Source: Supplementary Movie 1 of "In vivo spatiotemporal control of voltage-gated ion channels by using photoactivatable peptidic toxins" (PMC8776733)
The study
The authors attach a light-removable chemical cage (Nvoc) to HwTxIV, a peptide toxin that inhibits voltage-gated sodium channels, and test the caged toxin (HwTxIV-Nvoc) before and after UV light in cell lines, brain slices and animals.

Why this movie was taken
It belongs to the brain-slice tests. A layer-5 pyramidal neuron in a mouse neocortical slice is patched at the soma and filled with the sodium indicator ING-2, with HwTxIV-Nvoc applied. There are three episodes: sodium imaging before uncaging, at fast time resolution; the UV flash over the soma and axon initial segment (AIS), at slower resolution; and sodium imaging after uncaging, with the soma depolarized by injected current to match the earlier action potential peak. Top left: the neuron, with a yellow box around the enlarged region below (soma edge and AIS). False colour shows sodium change, 0.35 to 1.40 mM. Right: somatic membrane potential (bar 20 mV) and a clock in ms. Both scale bars 30 µm. Imaging was at 10 kHz, averaged over four trials. The clock is not continuous across episodes.

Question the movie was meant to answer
How does the sodium signal in the AIS during somatic depolarization compare before and after UV light is applied to the caged toxin?

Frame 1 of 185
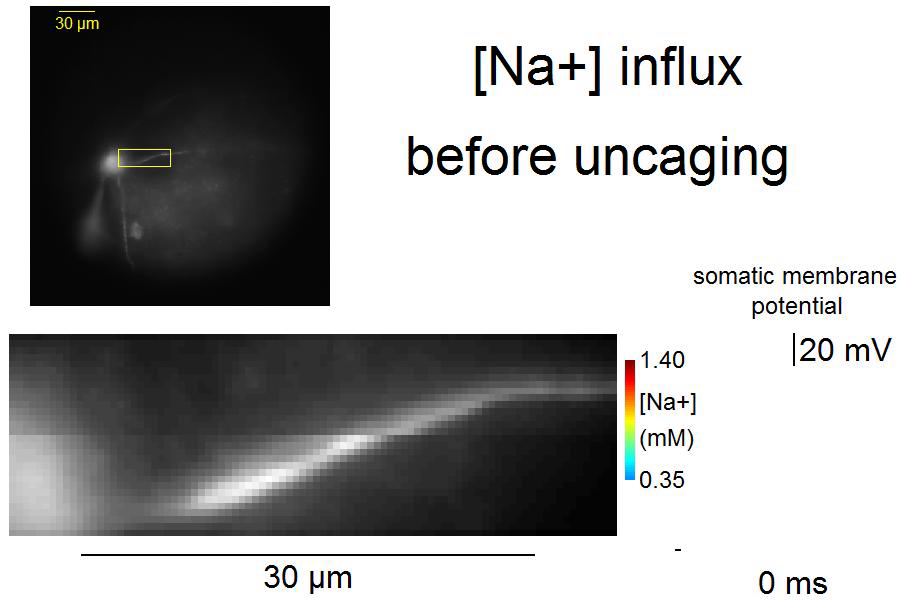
The layer-5 pyramidal neuron is at rest, its axon initial segment (AIS) not yet admitting measurable extra sodium: the clock reads 0 ms, the somatic voltage trace is only a starting dash, and no part of the AIS has reached the 0.35 mM floor of the sodium-change scale. The greyscale picture is resting ING-2 fluorescence, which outlines the dye-filled soma edge and the thin axon leaving it; its uneven brightness reflects dye, process thickness and focus rather than a map of sodium.

In these neurons, other work shows that the AIS carries densely packed voltage-gated sodium channels, mainly Nav1.2 near the soma and Nav1.6 further out. Depolarization opens them, sodium runs down its gradient, and the spike usually starts in the distal AIS before invading the soma and axon. Because the AIS is thin, that influx raises its sodium concentration far more than in the bulky soma.

HwTxIV normally binds a channel voltage sensor and hinders its activation. The Nvoc cage should prevent this, so the channels are presumably still available although caged toxin is present. This first episode will record the sodium influx they can deliver, the reference for judging what UV-released toxin takes away.

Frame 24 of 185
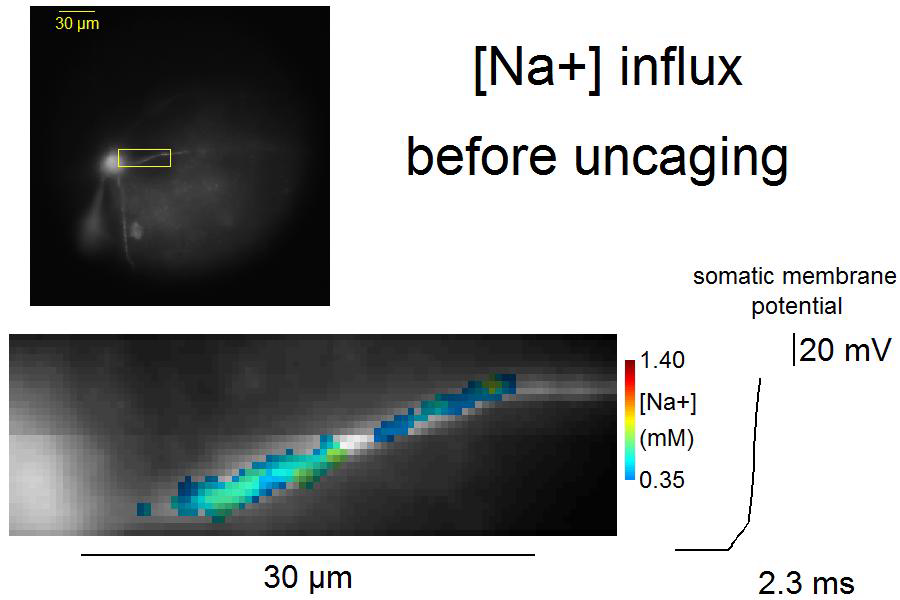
The neuron is firing an action potential, and AIS sodium channels are opening fast enough to load the thin process within a fraction of a millisecond. The soma stays flat to about 1.4 ms, ramps up by roughly 15 mV over the next half millisecond, then jumps to about 100 mV above rest by 2.3 ms. The sharp break between ramp and upstroke fits a spike arriving from the AIS, where channels probably opened regeneratively first.

Sodium entry agrees: at 1.9 ms, still on the somatic ramp, only a few proximal and middle AIS patches pass the 0.35 mM floor, perhaps partly noise, and a first distal spot joins them at 2.0 ms. By 2.3 ms, most of the proximal AIS has gained roughly 0.5 to 0.8 mM, and the distal part less, apart from one higher spot. Because sodium accumulates, this map shows total entry so far, so it cannot pinpoint the initiation site; the gap between the two stretches is merely below the floor, not necessarily channel-free. Caged toxin clearly leaves enough channels working for a full spike.

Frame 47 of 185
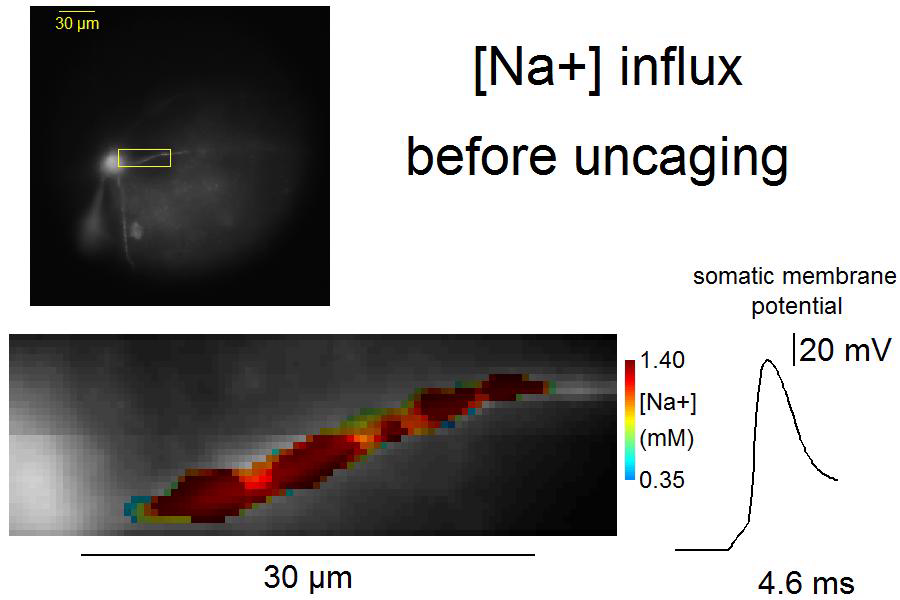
The AIS keeps taking in sodium after the somatic spike has peaked, so much of its load arrives during repolarization. The soma tops out near 115 mV above rest at about 2.6 ms, then falls to roughly 40 mV above rest by 4.6 ms, the decline slowing late. At 2.7 ms most of the AIS is still around 0.5 to 0.8 mM; the middle and distal stretches climb steeply by 3.4 ms, and the proximal part catches up by 3.8 ms.

Channels that have not yet inactivated probably carry this late entry, because the driving force on sodium grows as voltage falls from the peak; some indicator lag could add to the apparent delay. The former gap has filled, probably by local entry, since diffusion covers only a micrometre or two in this time. By 4.2 to 4.6 ms most of the AIS sits near the 1.40 mM ceiling, which may hide further differences. The sodium stays because pumping and diffusion clear it much more slowly than the spike ends.

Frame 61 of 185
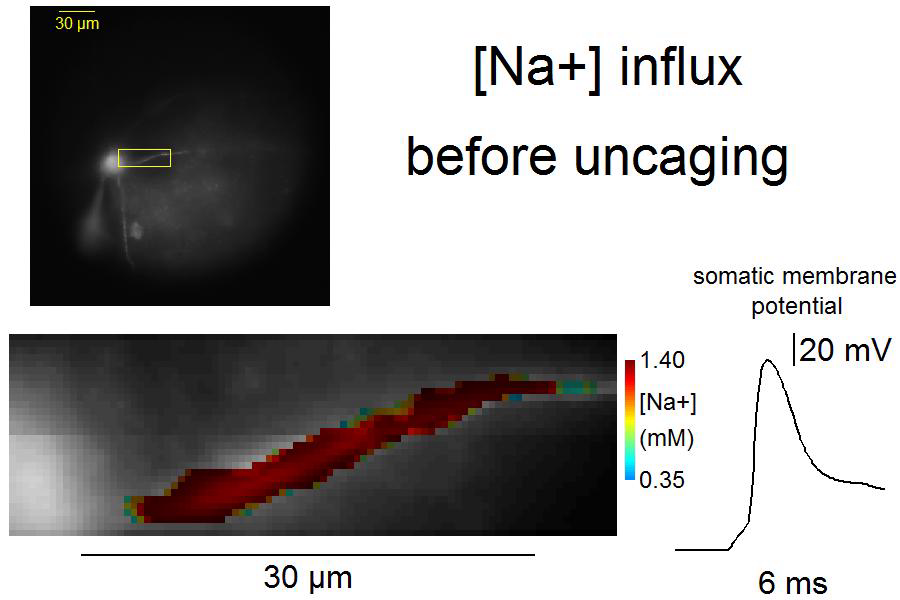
The AIS has nearly finished loading sodium, and the neuron has moved from the spike into a slow afterdepolarization. The soma hovers about 40 mV above rest, slipping only about 5 mV between 4.6 and 6 ms with no second spike. Injected current still flowing, or charge returning from the dendrites, could hold it there. Most sodium channels are probably inactivated by now, although a small persistent current may continue at this voltage.

The proximal stretch that lagged at 4.6 ms comes level with its neighbours by about 5 ms. That dip was only about 2 µm wide, so diffusion could have helped erase it alongside residual entry. The middle stretch, roughly 6 µm long, also fills: it flickers between samples but climbs from about 1.1 to between 1.2 and 1.3 mM by the end, the slowest part of the AIS to load. The faint 0.4 to 0.6 mM signal just beyond the distal end flickers without a clear trend. With nearly the whole AIS close to the 1.40 mM ceiling, further gain would be hidden. No clearance is visible: pumping and diffusion into the soma and axon are too slow to empty it in 1.4 ms.

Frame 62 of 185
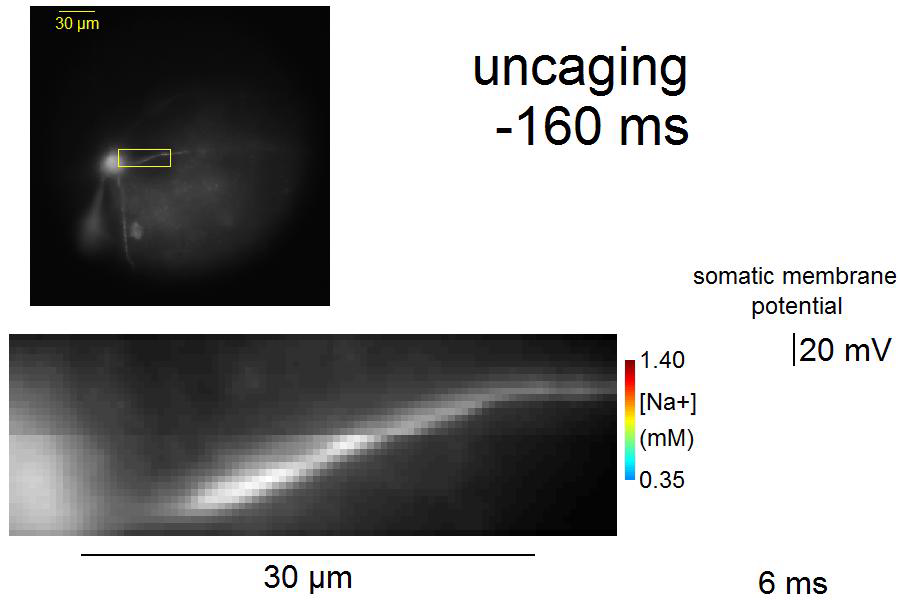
The neuron now enters a separate episode, 160 ms before the UV flash, so the loss of the AIS sodium map is a cut between recordings rather than clearance. In similar axons, a load near 1.4 mM takes tens to hundreds of milliseconds or more to leave, mainly by diffusion, so it would not vanish between adjacent samples. The greyscale soma edge and AIS are the same resting picture that lay beneath the earlier sodium map, so they carry no new information about the cell at this moment. The voltage trace is gone and the 6 ms reading is left over from the spike episode, so the cell is probably at rest, but nothing here confirms it.

HwTxIV-Nvoc should still be caged around the cell, leaving the channels able to open as they did during the spike. UV should split off the Nvoc group and free active toxin locally. The released peptide must then reach the channels' extracellular face and bind a voltage sensor, so block will probably lag behind the light.

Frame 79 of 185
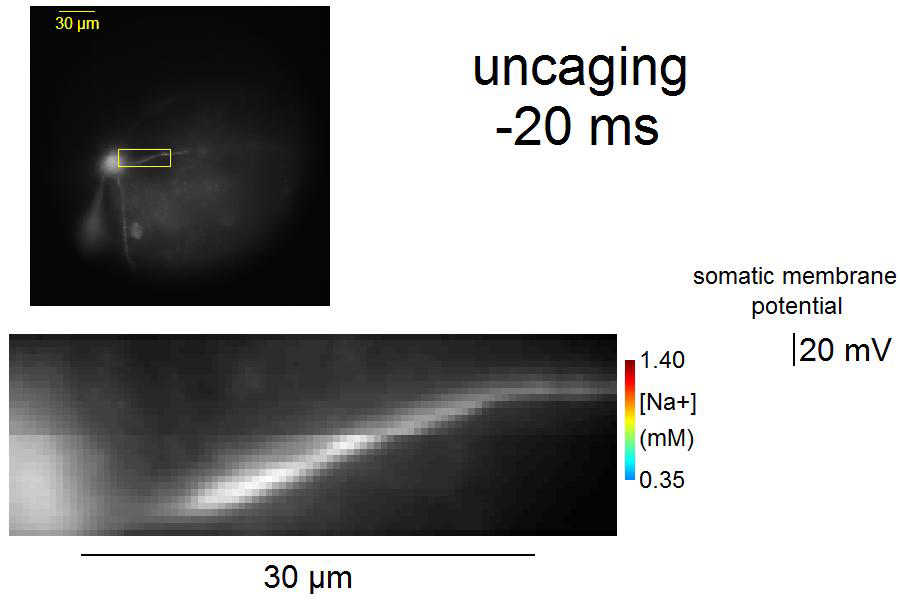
The neuron shows no visible change from 160 to 20 ms before the UV flash. In the overview, which is recorded live through most of this interval, the soma keeps its position and its ING-2 brightness to within 1%, so the cell neither drifts, visibly swells nor loses dye. The surrounding tissue and the thin processes seen against it fade by a few percent, as expected from bleaching under the imaging light. The enlarged AIS view is still the resting picture from the first episode and cannot be used to judge the AIS. This is the dark baseline against which any effect of the light can be judged.

The steady picture does not prove that the AIS was silent. A rise of about 1 mM probably alters ING-2 fluorescence by only a few percent, which is hard to see in raw greyscale, and no sodium map or voltage trace is shown here. With no UV delivered yet, HwTxIV-Nvoc should remain caged in the tissue around the AIS, and the sodium channels should be as available as they were for the first spike.

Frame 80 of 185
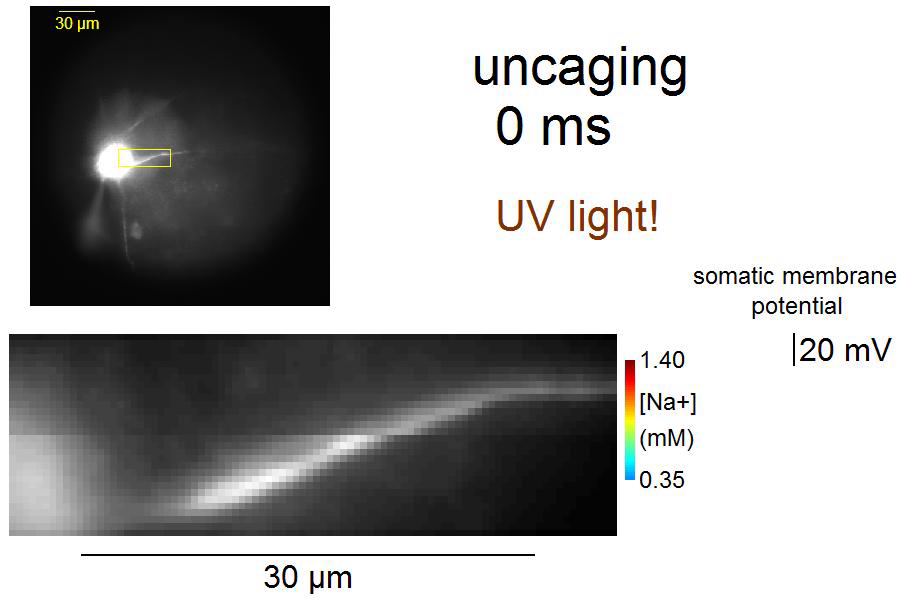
The UV flash reaches the soma and AIS at 0 ms, so Nvoc cages should now be breaking and releasing active HwTxIV in the surrounding extracellular space. The soma jumps to saturation within one 20 ms step, and the proximal axon and a nearby dendrite brighten inside a lit patch roughly 80 µm wide, while more distant processes change much less. That pattern marks where the light lands: UV is probably exciting ING-2, with some tissue autofluorescence. It is not evidence of sodium entry, since the bulky soma could hardly gain enough sodium to brighten this much.

Photolysis of such cages is generally fast, but the freed peptide must still diffuse and bind the channels' voltage sensors, so little block is expected yet and none can be seen here.

The AIS itself lies in the light: in the overview its stretch of axon brightens about 3.5-fold, so toxin should be released right beside the channels. The enlarged AIS view does not follow the flash because it is a still reference.

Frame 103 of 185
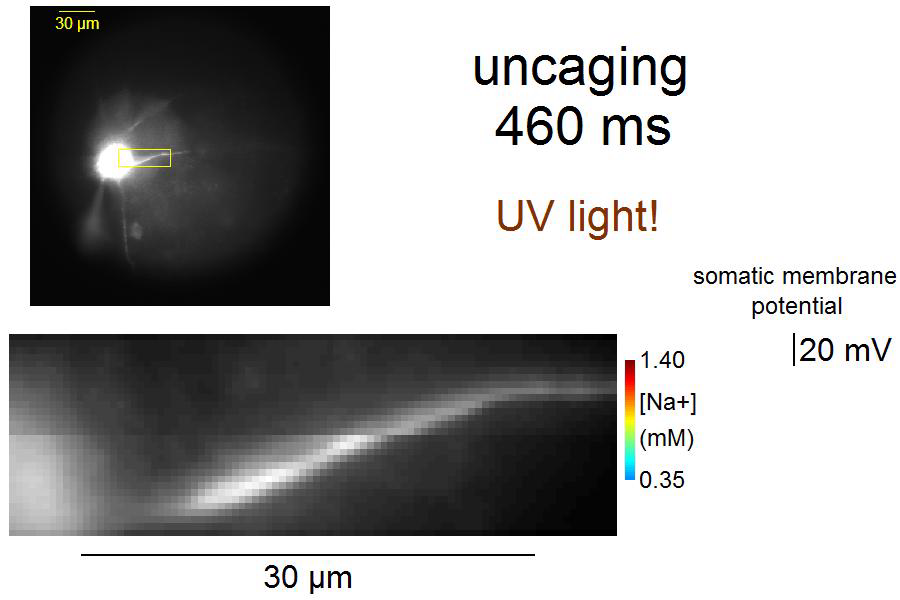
The neuron stays under continuous UV from 0 to 460 ms, so active HwTxIV is probably accumulating around the soma and AIS as more Nvoc cages break. The lit soma, proximal axon and nearby dendrites keep their shape and position, with at most a slight fading around the soma that could be dye bleaching. Nothing here suggests swelling or gross light damage, although subtler injury would not show.

A peptide of about 4 kDa should diffuse only roughly 10 µm through tissue in this time, so most freed toxin probably remains within the roughly 80 µm lit patch, close to the AIS channels. HwTxIV is known to trap the domain II voltage sensor in its resting position; if the cell is at rest, as is likely, the sensors are favourably placed for binding. Whether block has begun cannot be judged, because neither sodium change nor voltage is displayed.

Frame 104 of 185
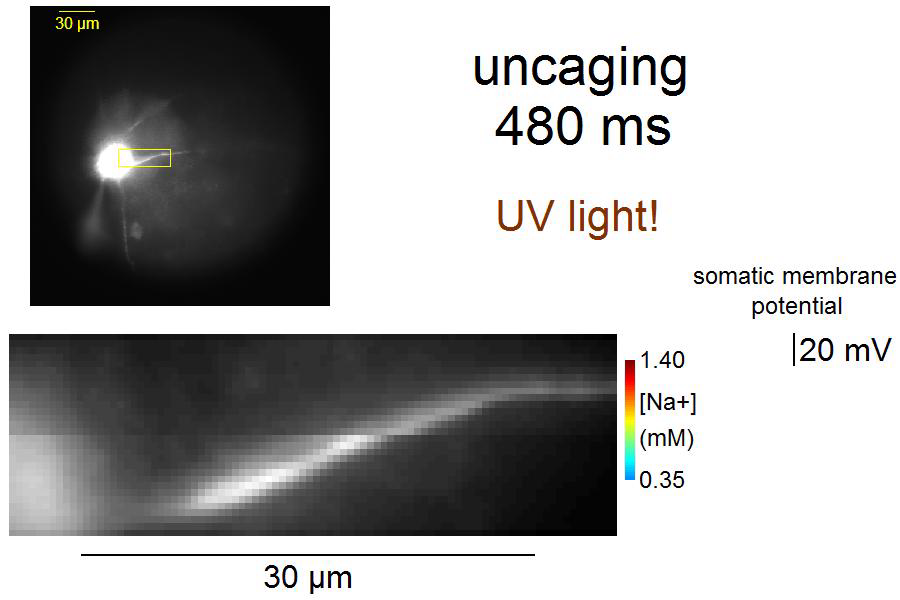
The neuron shows no visible change between 460 and 480 ms, with the UV still on. The soma, proximal axon and nearby dendrite keep their outline and brightness, so the cell remains structurally intact and the light still falls on the same membrane.

Uncaging probably continues wherever caged toxin remains or diffuses in, but these 20 ms add only about 4% to the exposure so far, and freed HwTxIV would move only another micrometre or two in that time. Toxin occupancy of the AIS channels is therefore probably rising gradually, limited more by local toxin concentration and binding rate than by the photochemistry. The soma's saturated, UV-driven brightness would hide any small ING-2 change there. How many channels are now blocked can be tested only by depolarizing the cell again and measuring sodium entry.

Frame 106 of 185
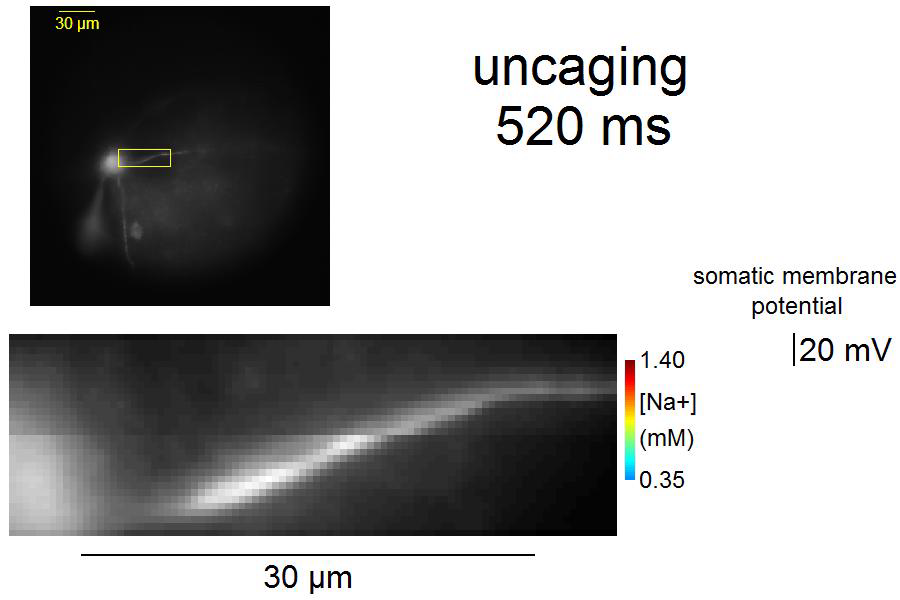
Release of active HwTxIV around the soma and AIS has now essentially stopped, because the UV goes off between 500 and 520 ms and no further Nvoc cages should break. At 500 ms the soma is still saturated, but the proximal axon and lit surroundings have already lost about 30 to 40% of their added brightness, probably because the light ended partway through that exposure; by 520 ms the soma has left saturation and the axon and nearby dendrites are back near their starting level. Such an abrupt drop supports the earlier reading that UV was exciting the dye and tissue: sodium could not leave the bulky soma this fast.

The cell keeps its soma, axon and dendrite outlines, and the soma returns to within about 1% of its brightness before the flash, so about half a second of UV caused no gross swelling or dye loss. Toxin already freed should keep binding AIS channels while it spreads, and would probably take seconds to thin out across the lit patch. Block may therefore still be growing in the dark, but no voltage or sodium signal here tests it.

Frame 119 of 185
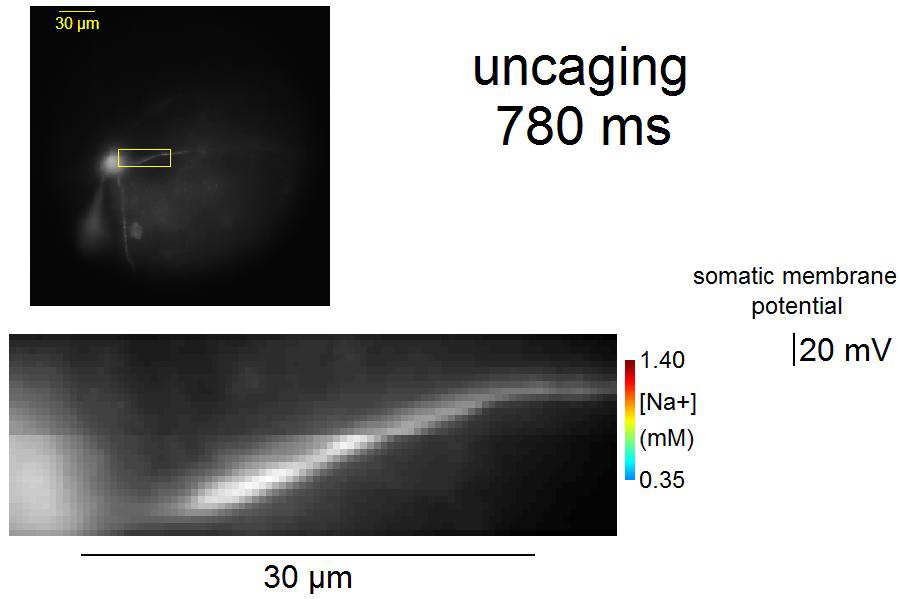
The neuron shows no visible structural change in the 260 ms after the UV ended. The soma, proximal axon and dendrites keep the same outline and position from 520 to 780 ms, with no delayed swelling, blebbing or dye loss. The soma's ING-2 brightness fell with the light and then stayed level, as expected if the flash simply added excitation. The axon and dendrites fade by a few percent, but so does the unlabelled tissue around them, so this is better read as bleaching than as sodium leaving; a change of about 1 mM would be too small to see here.

The active step is now probably hidden: freed HwTxIV finding and holding voltage sensors on AIS channels. In sensory neurons, 1 µM HwTxIV takes about 25 s to act on toxin-sensitive sodium currents and washes off over about 90 s (PMC3691182), so unless the local concentration is much higher, occupancy is probably still low and rising. In this interval the peptide should spread only several micrometres, leaving most of it near the AIS. Without a depolarization to open the channels, block remains untested.

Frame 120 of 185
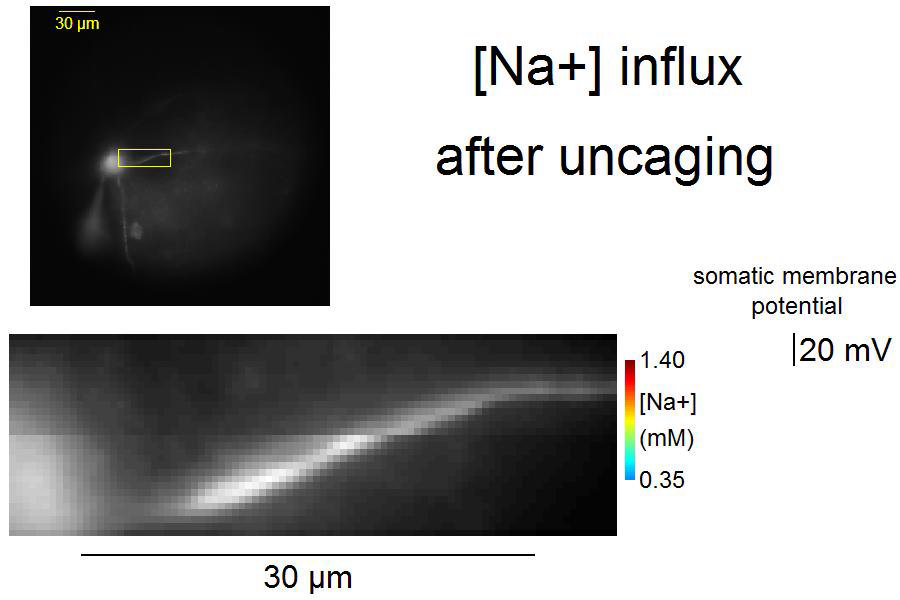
The movie passes from the UV episode to the post-uncaging test without showing the neuron anew: the picture is carried over from the last UV sample, so its lack of change says nothing about the cell in between. The clock has gone and the new episode is only announced, so an unknown time separates it from 780 ms. That gap matters biologically, because freed HwTxIV at about micromolar concentration probably needs tens of seconds to occupy most AIS channels, while diffusion dilutes it. The AIS carries no sodium map and the soma no voltage trace yet, so block is still untested.

The soma will be depolarized by injected current to the earlier spike's peak. Without that step, a weaker sodium signal could simply mean that the cell failed to spike and its channels never saw enough voltage. With the somatic peak matched, reduced AIS entry would point to fewer channels able to open. The match is imperfect, because current injected at the soma may not reproduce a spike's speed, or the voltage reached in the AIS itself.

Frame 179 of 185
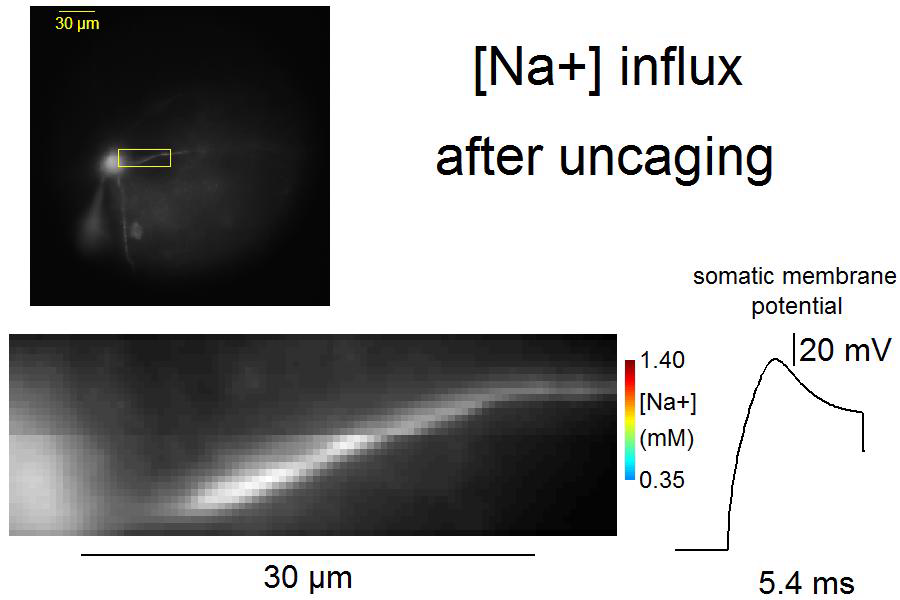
The AIS no longer takes up measurable sodium when the soma is depolarized: through 5.4 ms no stretch passes the 0.35 mM floor, whereas most of it neared 1.40 mM by this time before UV. Entry has therefore fallen by roughly three-quarters or more where the earlier load was near the ceiling, though a smaller influx could remain hidden. Freed HwTxIV is probably holding voltage sensors at rest, so few channels open; Nav1.2 and Nav1.6 are both sensitive to it (PMC8722715).

The soma steps up by about 24 mV almost at once near 1.4 ms, then rises smoothly, slowing toward a recorded peak near 115 mV above rest at 2.9 ms, without the earlier ramp-to-upstroke break. Injected current is evidently charging the membrane; potassium channels probably drive the sag to about 85 mV.

At 5.4 ms, when current presumably stops, the trace drops abruptly by about 23 mV, mirroring the opening step. Jumps of equal size at both ends suggest an uncorrected pipette voltage error, although very fast local charging could contribute, so the true peak may be nearer 95 mV than the matched value. The depolarization would still be large, and it lasts about three times longer than the spike, favouring channel block, although light damage needs a UV-only control.

